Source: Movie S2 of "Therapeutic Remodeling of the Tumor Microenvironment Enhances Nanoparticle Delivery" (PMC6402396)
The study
The authors implant murine GL261 glioma cells, with or without GFP, into the brains of C57BL/6 mice and image them in the living animal by two-photon microscopy through a transparent cranial window. They examine tumour vessels and extracellular matrix, and test antibodies against VEGFR-2 (DC101) and TGF-β1.

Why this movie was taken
Movies S1 and S2 are cited together in the basic description of brain tumour vessels, before the antibody treatments, so the tumour is probably untreated (not stated for this file). Single panel. Green is most likely GFP-labelled tumour cells and red a fluorescent dextran in the blood vessels, as in the paper's other intravital images; neither is labelled here. The printed clock runs from 0.00 to 223.30 s over 291 frames, about 0.77 s apart on average. No scale bar is visible.

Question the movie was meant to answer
How does blood move through the vessels in this field over time?

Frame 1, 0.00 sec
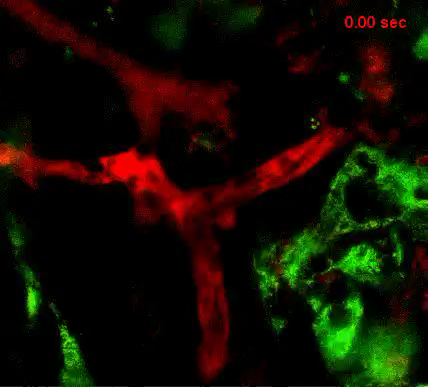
This is a living glioma in mouse brain, where tumour cells depend on a vessel network that carries oxygen and would also carry any injected drug. The vessel signal is most likely dextran dissolved in plasma. Red cells exclude the dye, so they should pass as dark shadows, and their movement from frame to frame would reveal flow. In healthy cortex, pressure differences drive red cells through capillaries quickly and mostly in one direction. In tumours, irregular calibre, leaky walls and compression often make flow slow, intermittent or even reversing. The movie tests which of these happens here.

At the start, plasma fills a junction where three main arms meet. The network is uneven: one arm is narrow and opens into a brightly filled swelling, and short bulges sit beside the junction. Dark streaks within the two other arms are probably red cells, singly or in files, so these segments contain blood. The dimmer junction may hold more packed cells or lie partly out of focus, as the broad neighbouring vessel probably does. Dye appears largely confined to the vessels. Presumed GFP-labelled glioma cells form a dense cluster on one side, with elongated cells on the other. A single frame cannot show whether the blood is moving, or which way.

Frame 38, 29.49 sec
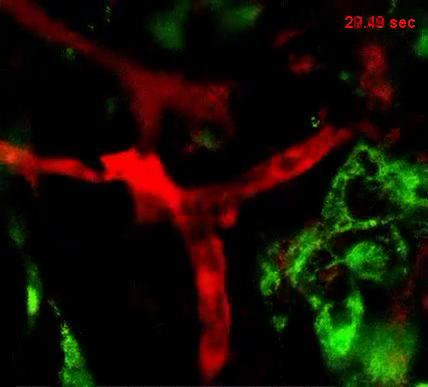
Blood passes this junction too quickly to follow: in the junction and descending arm, the red-cell shadows rearrange almost completely between frames 0.77 s apart, and many look drawn out along the vessel, as fast cells would be during a scan. Flow is therefore brisk, although its direction is unresolved.

The swelling behaves differently. It fills almost uniformly with dextran-rich plasma within a few seconds. At about 18–20 s red-cell shadows spread into it from the lobe beside the junction, change only gradually while the junction keeps flickering, and clear by about 27 s. It is probably a slower, partly sheltered region that exchanges cells with the main stream. Swings between plasma-rich and cell-rich blood could arise from uneven splitting at an upstream branch (plasma skimming); abnormal branching is known to bias red-cell distribution in tumour vessels (PMC7668105). The side bulge, steadily fluorescent, may be a blind pocket.

In the arm near the glioma cluster, an oval shadow holds its place from the first seconds while the pattern around it changes. A slow or adherent cell, perhaps a leukocyte, fits best.

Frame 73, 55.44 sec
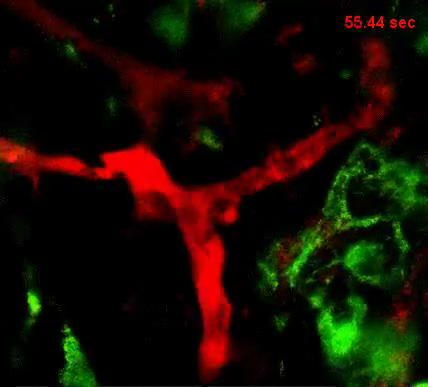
Red-cell-rich blood still crosses the junction and descending arm too fast to follow, with its pattern replaced at almost every step, while cells carried into the swelling nearly stop. A plasma-rich pulse fills the descending arm at 37–38 s, brightens the junction for a single frame and is gone by 38.5 s. From about 39 s red-cell shadows enter the swelling from the lobe beside the junction, and from about 42 to 46 s individual rounded shadows sit almost still there; most wash out by 48 s. The swelling is thus a slow side region, even when the main stream beside it is brisk.

At 29–33 s and again near 51 s the swelling is plasma-rich while the junction stays dark, so the junction probably receives red cells from another arm, most likely the one beside the glioma cells. Direction is still unproven.

In that arm, the oval shadow stays at the same site, strengthening the case for an adherent cell. From about 46 s a similar shadow lies at the mouth of the side bulge.

At 55.44 s the arm joins a distal segment in a single frame, just as a neighbouring vessel dims. A sudden change in depth explains this better than a newly perfused vessel.

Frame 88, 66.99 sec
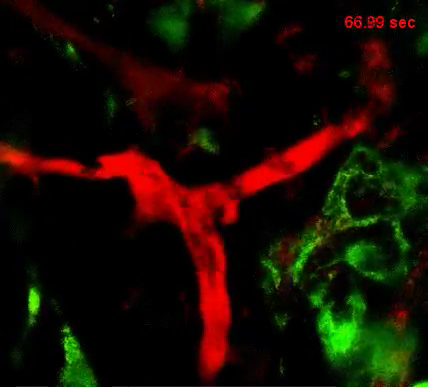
Flow through the junction drops abruptly just after 55 s, and for about 10 s red cells move slowly enough to follow. In the arm beside the glioma cells, a dextran-rich stretch of plasma forms at the far end by about 58–59 s and advances toward the junction at roughly 0.4 arm widths per second, then faster, arriving near it by 67 s. In the descending arm, matching red-cell patterns move away from the junction by about a quarter to a third of the vessel's width per 0.77 s step near 60–61 s, and by only about a seventh at 62–64 s. These tracks show inflow through the glioma-adjacent arm and outflow down the descending arm.

At 65–66 s the outlet speeds up again: it turns plasma-rich within one frame, then carries long dark streaks that change at every step. The plasma in the glioma-adjacent arm still moves more slowly, so another inlet, probably the swelling, supplies some of the faster outflow.

The cause of the slowdown is not visible. An upstream obstruction, a pressure change or tissue movement could each do it. In mouse cortex, stalls of only seconds lower capillary oxygen (PMC12340613). A shadow remains near the oval site as plasma replaces the blood around it, favouring an adherent cell.

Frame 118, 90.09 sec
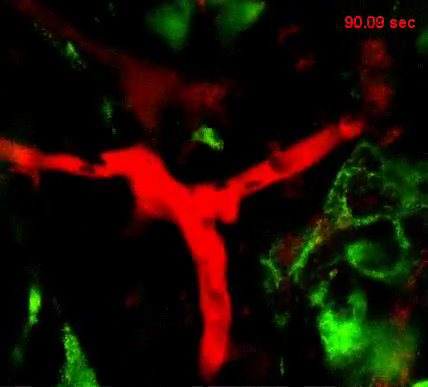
The inlets now run at very different speeds. By 68–70 s the arm beside the glioma cells holds almost cell-free plasma that scarcely moves, while the descending arm carries red-cell shadows that change at every step. Shadows pass through the swelling at about 69–70 s and keep appearing in the descending arm until about 77 s. Because the glioma-adjacent arm is already clear, these cells probably come by way of the swelling. They mostly fade by 82–86 s, leaving plasma in all three arms.

A small dark streak leaves the oval site at about 84 s and creeps steadily toward the junction, covering about half an arm width between 86 and 90 s. It is a slow cell, and shows that this plasma is still moving, far more slowly than blood in the outlet. Partial obstruction upstream fits better than plasma skimming alone, which would thin out cells without slowing the stream. Dissolved drug would still enter here, but little oxygen.

The oval shadow stays put, another persists in the narrow neck, and one remains at the entrance to the descending arm beside the bulge, which now opens freely into the junction. Each could be a held cell.

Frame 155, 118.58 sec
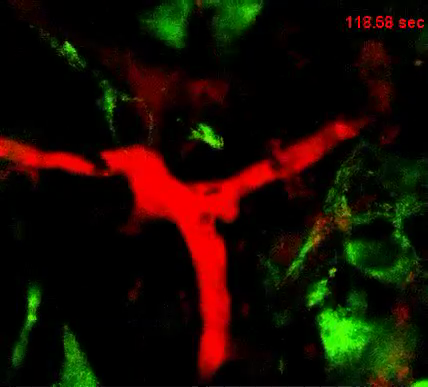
Slow plasma in the glioma-adjacent arm and quicker flow through the outlet continue side by side. The streak followed earlier reaches the junction at about 93 s, completing its slow passage rather than stalling. Bursts of red-cell shadows cross the swelling and descending arm at about 94–95 s; the swelling clears within a few seconds and the descending arm by about 105 s. Smaller groups reach the swelling near 105 and 114 s and show farther down the outlet about a second later. The glioma-adjacent arm carries few shadows at these moments, so the swelling is probably a second inlet, fed by the narrow arm or by a branch out of view.

From about 114 s new shadows enter the distal part of the glioma-adjacent arm and creep toward the oval site, so red cells are returning there slowly. Another streak lies almost still against the junction wall from about 115 s.

The dark gap in the narrow neck has been present since the start and rocks slightly from frame to frame. A lodged cell or a constricted stretch out of plane could look alike. The oval shadow and the one at the outlet's entrance persist, favouring held cells. Plasma and red cells remain poorly matched, probably making oxygen delivery uneven.

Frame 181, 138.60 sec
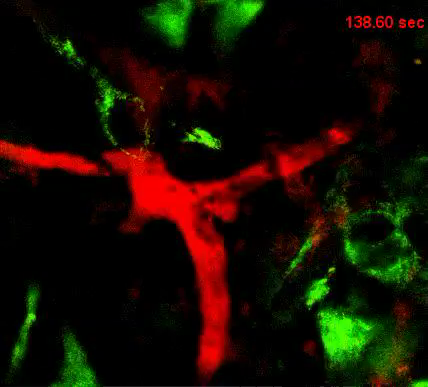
Flow through the arm beside the glioma cells speeds up again, ending its slow, plasma-rich spell. Until about 121 s its few shadows creep toward the junction. Some cross into the junction at 122–124 s, and from about 124 s the mottling along the arm is replaced between frames. By 127–132 s red-cell-rich blood extends through the arm, the junction and one side of the descending arm. This again shows inflow from the glioma side. Clearing of an upstream obstruction or a rise in driving pressure could explain the recovery, but neither is visible. The streak against the junction wall leaves as flow recovers, so it was only temporarily held.

The returning cells keep mostly to the side of the descending arm fed by that inlet, while the swelling and the opposite margin stay plasma-rich. Two streams joining with little mixing would do this. The swelling's plasma may enter through the narrow neck, where a dark gap persists. A few small shadows reach its junction side by 138 s.

The oval shadow's site now looks like a band across the lumen. Cells pass to both sides of it, so an adherent cell, wall fold or overlying structure fits better than a complete plug; an abrupt change in the view at 138 s may exaggerate it.

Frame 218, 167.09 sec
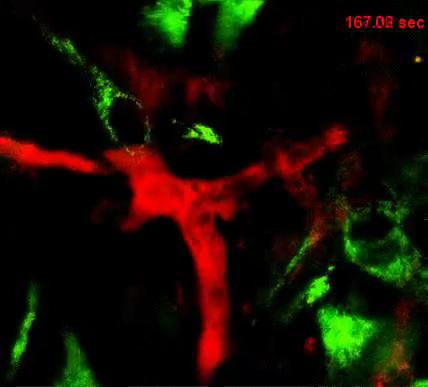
Red-cell-containing blood keeps moving briskly through the arm beside the glioma cells, so its slow, plasma-rich spell was temporary. That arm and the junction stay mottled throughout, and the shadows there and in the descending arm are replaced between successive frames, as uneven groups of fast-passing cells would be.

The swelling remains mostly plasma-rich, with only a few small shadows near 143 and 158 s. At about 152 s, curved dark streaks run from the edge of the swelling and junction into the descending arm. These look like streams bending into a shared outlet, which makes stagnant plasma in the swelling less likely, though its speed is unknown. The neck's dark gap persists and alters mainly in single frames when the whole view shifts, as at about 143 and 159 s, so there is no clear sign of a cell being released there.

The shadow beside the bulge keeps its place throughout, though passing streaks partly hide it near 152 s. A cell held at the outlet's entrance is therefore more likely than a succession of cells. The band across the glioma-adjacent arm is less distinct by 167 s, when focus has also shifted.

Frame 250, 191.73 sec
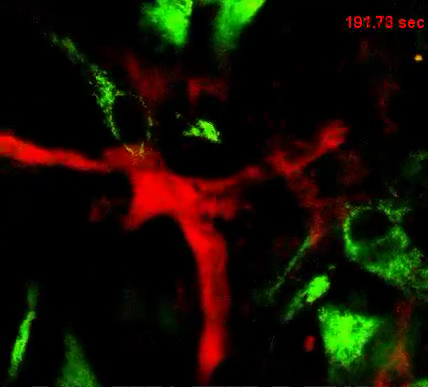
Both inlets still seem to feed the descending arm, but their shares shift. Around 175 s red-cell shadows from the glioma-adjacent arm fill most of the outlet's width, while plasma in the swelling meets the cell-rich junction at a sharp edge. By 188–192 s a plasma-rich stream bends from the swelling along its own side of the outlet, leaving the shadows on the opposite side. Two streams that join with little mixing, fed by fluctuating inflows, would do this, so plasma in the swelling is probably draining rather than trapped.

The narrow neck's dark gap remains until about 187 s and then fades. At the same time the swelling's upper part dims and the glioma process beside it sharpens, so a gradual depth change probably blurs the neck, and release of a lodged cell is not shown.

A shadow beside the bulge stays near the outlet's entrance to the end of this interval amid mottling that changes from frame to frame, again consistent with an adherent cell.

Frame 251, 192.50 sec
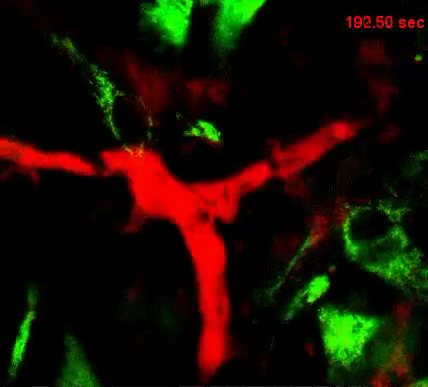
The blood did not suddenly turn plasma-rich at 192.50 s. The vessels in this frame repeat, shadow for shadow, those seen at 125.5 s, when red cells were just returning through the arm beside the glioma cells. The glioma cells, in contrast, match the frames just before. Neither a new plasma front nor a shift in depth would recreate the same passing red cells, so the two channels shown together here probably come from different moments.

The uniformly bright arms, the refilled upper part of the swelling, the dark gap in the neck and the break across the glioma-adjacent arm therefore describe the earlier state and say nothing about flow now. Nor does the shadow at the outlet's entrance in this frame count as fresh evidence that a cell is still held there.

The last true view of the vessels, at 191.73 s, showed plasma from the swelling and red-cell-rich blood from the glioma side running side by side into the outlet. The glioma cells keep their outlines and give no sign of tissue movement. Whether the two streams persist must be judged from vessels that were imaged at the time.

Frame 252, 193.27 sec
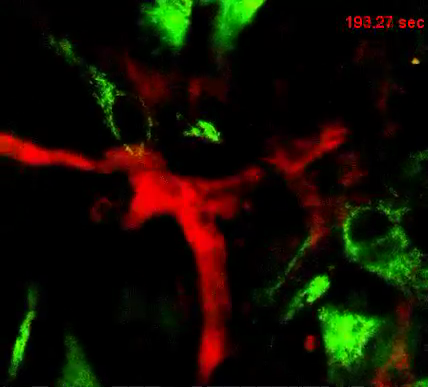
Two streams still share the outlet at 193.27 s: plasma-rich blood follows the swelling's side, while red-cell shadows occupy the glioma side, much as at 191.73 s. The glioma-adjacent arm and side bulge are dim and mottled again. This continuity across 1.5 s supports two inlets supplying the outlet together, and leaves no need for a plasma wave to have filled and left the network in between.

The swelling's upper part is dim, the neck's gap is indistinct, and a faint branch links the distal arm with vessels beside the glioma cells, all as before. The glioma cells' outlines are unchanged across the three frames, so tissue and focal depth appear steady here.

The shadow at the outlet's entrance remains in the place it held at 191.73 s, consistent with a held cell, although a wall fold is still possible. The finer mottling in the outlet has changed since then, as expected of passing red cells. The two-stream pattern stands, but flow speed cannot be judged from these two true views of the vessels.

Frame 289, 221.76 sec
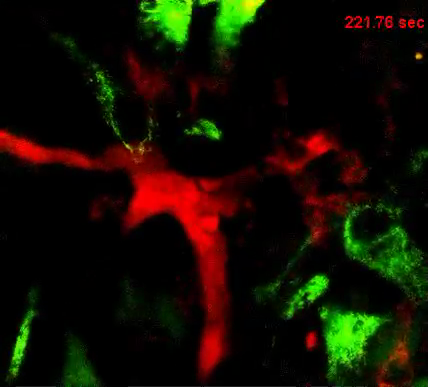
A cell held at the glioma-side edge of the outlet appears to leave. The shadow beside the bulge is still there at 201.7 s, and by the next frame, 202.5 s, dextran-rich plasma fills its site and stays to 221 s. A cell that was released or shifted explains this better than a fixed wall fold, so that option can be dropped for this site.

The new plasma patch stays in place for the rest of this interval while dark, curved margins surround it and shadows in the outlet continue to change. It is therefore probably a sheltered pocket with red-cell-rich blood bending around it. A curved dark line at the mouth of the glioma-adjacent arm is equally persistent.

That arm and the descending outlet dim while the swelling stays plasma-rich, consistent with more red cells entering from the glioma side. However, the swelling's upper part also dims and the glioma process above it changes shape, so a depth drift probably contributes. Dissolved dye reaches these segments, but red cells remain unevenly shared.

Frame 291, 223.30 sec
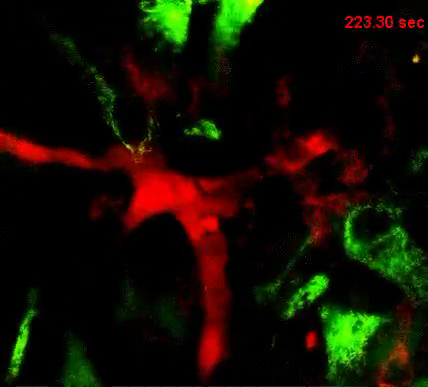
Red-cell-rich blood is still entering the outlet as the movie ends. Just below the sheltered plasma patch, a shadow appears on the glioma side by 222.5 s and spreads across more of the lumen by 223.3 s, shortening the bright plasma stream from the swelling. A small group of red cells arriving from the glioma-adjacent arm could do this, although their path is not tracked. The patch shrinks slightly but stays in place, and the curved line at that arm's mouth persists, so blood beside the outlet wall probably moves much more slowly than the main stream. The steady swelling makes a depth shift a less likely sole cause, though faint vessels nearby do change slightly.

Over the whole movie, flow is uneven rather than uniformly slow. Red cells mostly pass too quickly to follow, but the outlet slows for about 10 s from 55 s, and the glioma-adjacent arm stays slow until about 122 s. Tracked blood runs from that arm into the outlet, with the swelling probably a second inlet. No sustained reversal is seen in the tracked segments. Red cells and plasma divide unequally, so dye-filled vessels need not deliver oxygen steadily.

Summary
A three-armed tumour vessel carries plasma, presumably labelled with dextran, while red cells exclude the dye and pass as shadows. For the first 55 s blood crosses the junction and descending arm too fast to follow, while cells carried into a side swelling linger there for seconds. Just after 55 s flow drops abruptly. A plasma front then advances from the glioma-adjacent arm at about 58–67 s, and red cells can be followed down the descending arm. The outlet speeds up again at 65–66 s, but the glioma-adjacent arm stays slow and mostly cell-free until about 122 s. A single cell creeps along it at 84–93 s. Meanwhile bursts of red cells cross the swelling and outlet. From about 124 s red-cell-rich blood again moves briskly through the glioma-adjacent arm, and plasma from the swelling often runs beside it in the outlet. A shadow long held beside the side bulge vanishes at 202 s. The bright vessels at 192.50 s repeat the image from 125.5 s and are not a blood-flow event. Depth drifts across the movie, so slow changes in shape and brightness are not purely biological.

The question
The movie answers this largely for direction and only partly for speed. Blood enters through the glioma-adjacent arm and leaves by the descending arm: during the slow spell, red-cell patterns and a plasma front move that way (58–67 s), and later cells take the same inward route (84–93 and 114–124 s). The swelling is probably a second inlet, because shadows cross it and the outlet while the other arm is nearly clear; its own supply is inferred. Speed changes strongly. In the slow spell the plasma front advances about 0.4 arm widths per second, and outlet cells cover from about a third of a vessel width to almost none per 0.77 s step. At most other times red cells in the outlet pass too quickly for this sampling. No sustained reversal is seen in the tracked segments. Without a scale bar, absolute speed is unmeasured.

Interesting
1. One inlet slows for over a minute while the shared outlet recovers within about 10 s. An upstream obstruction, a pressure change or tissue movement could cause this; none is visible. I am confident of the slowing, not of its cause. In mouse cortex, brief capillary stalls lower oxygen (PMC12340613). Wider, faster imaging with oxygen-sensitive phosphorescence would test cause and consequence here.

2. Plasma and red cells divide unequally: the swelling stays plasma-rich while the glioma-adjacent arm and outlet carry shadows (138.60, 193.27 s). Unequal splitting at upstream branches could let dye, or a drug, arrive without steady oxygen; abnormal tumour branching is thought to bias red-cell distribution (PMC7668105). I am moderately sure of the pattern, less of the cause. Labelled red cells and line scans would test it.

3. Shadows persist while blood changes around them, near the bulge until 201.7 s and across the glioma-adjacent arm. The first is probably an adherent leukocyte or trapped red cell, because plasma abruptly replaces it; the second could instead be a wall fold. Confidence is moderate for the first, low for the second. Leukocyte and endothelial labels with repeated z-stacks would separate these.

4. A presumed glioma cell's process appears to end at the swelling's wall (138.60–223.30 s). It could be anchoring to, or growing along, the vessel. Contact is uncertain because it came into view as depth drifted. Three-dimensional imaging with an endothelial label, repeated over days, would test this.

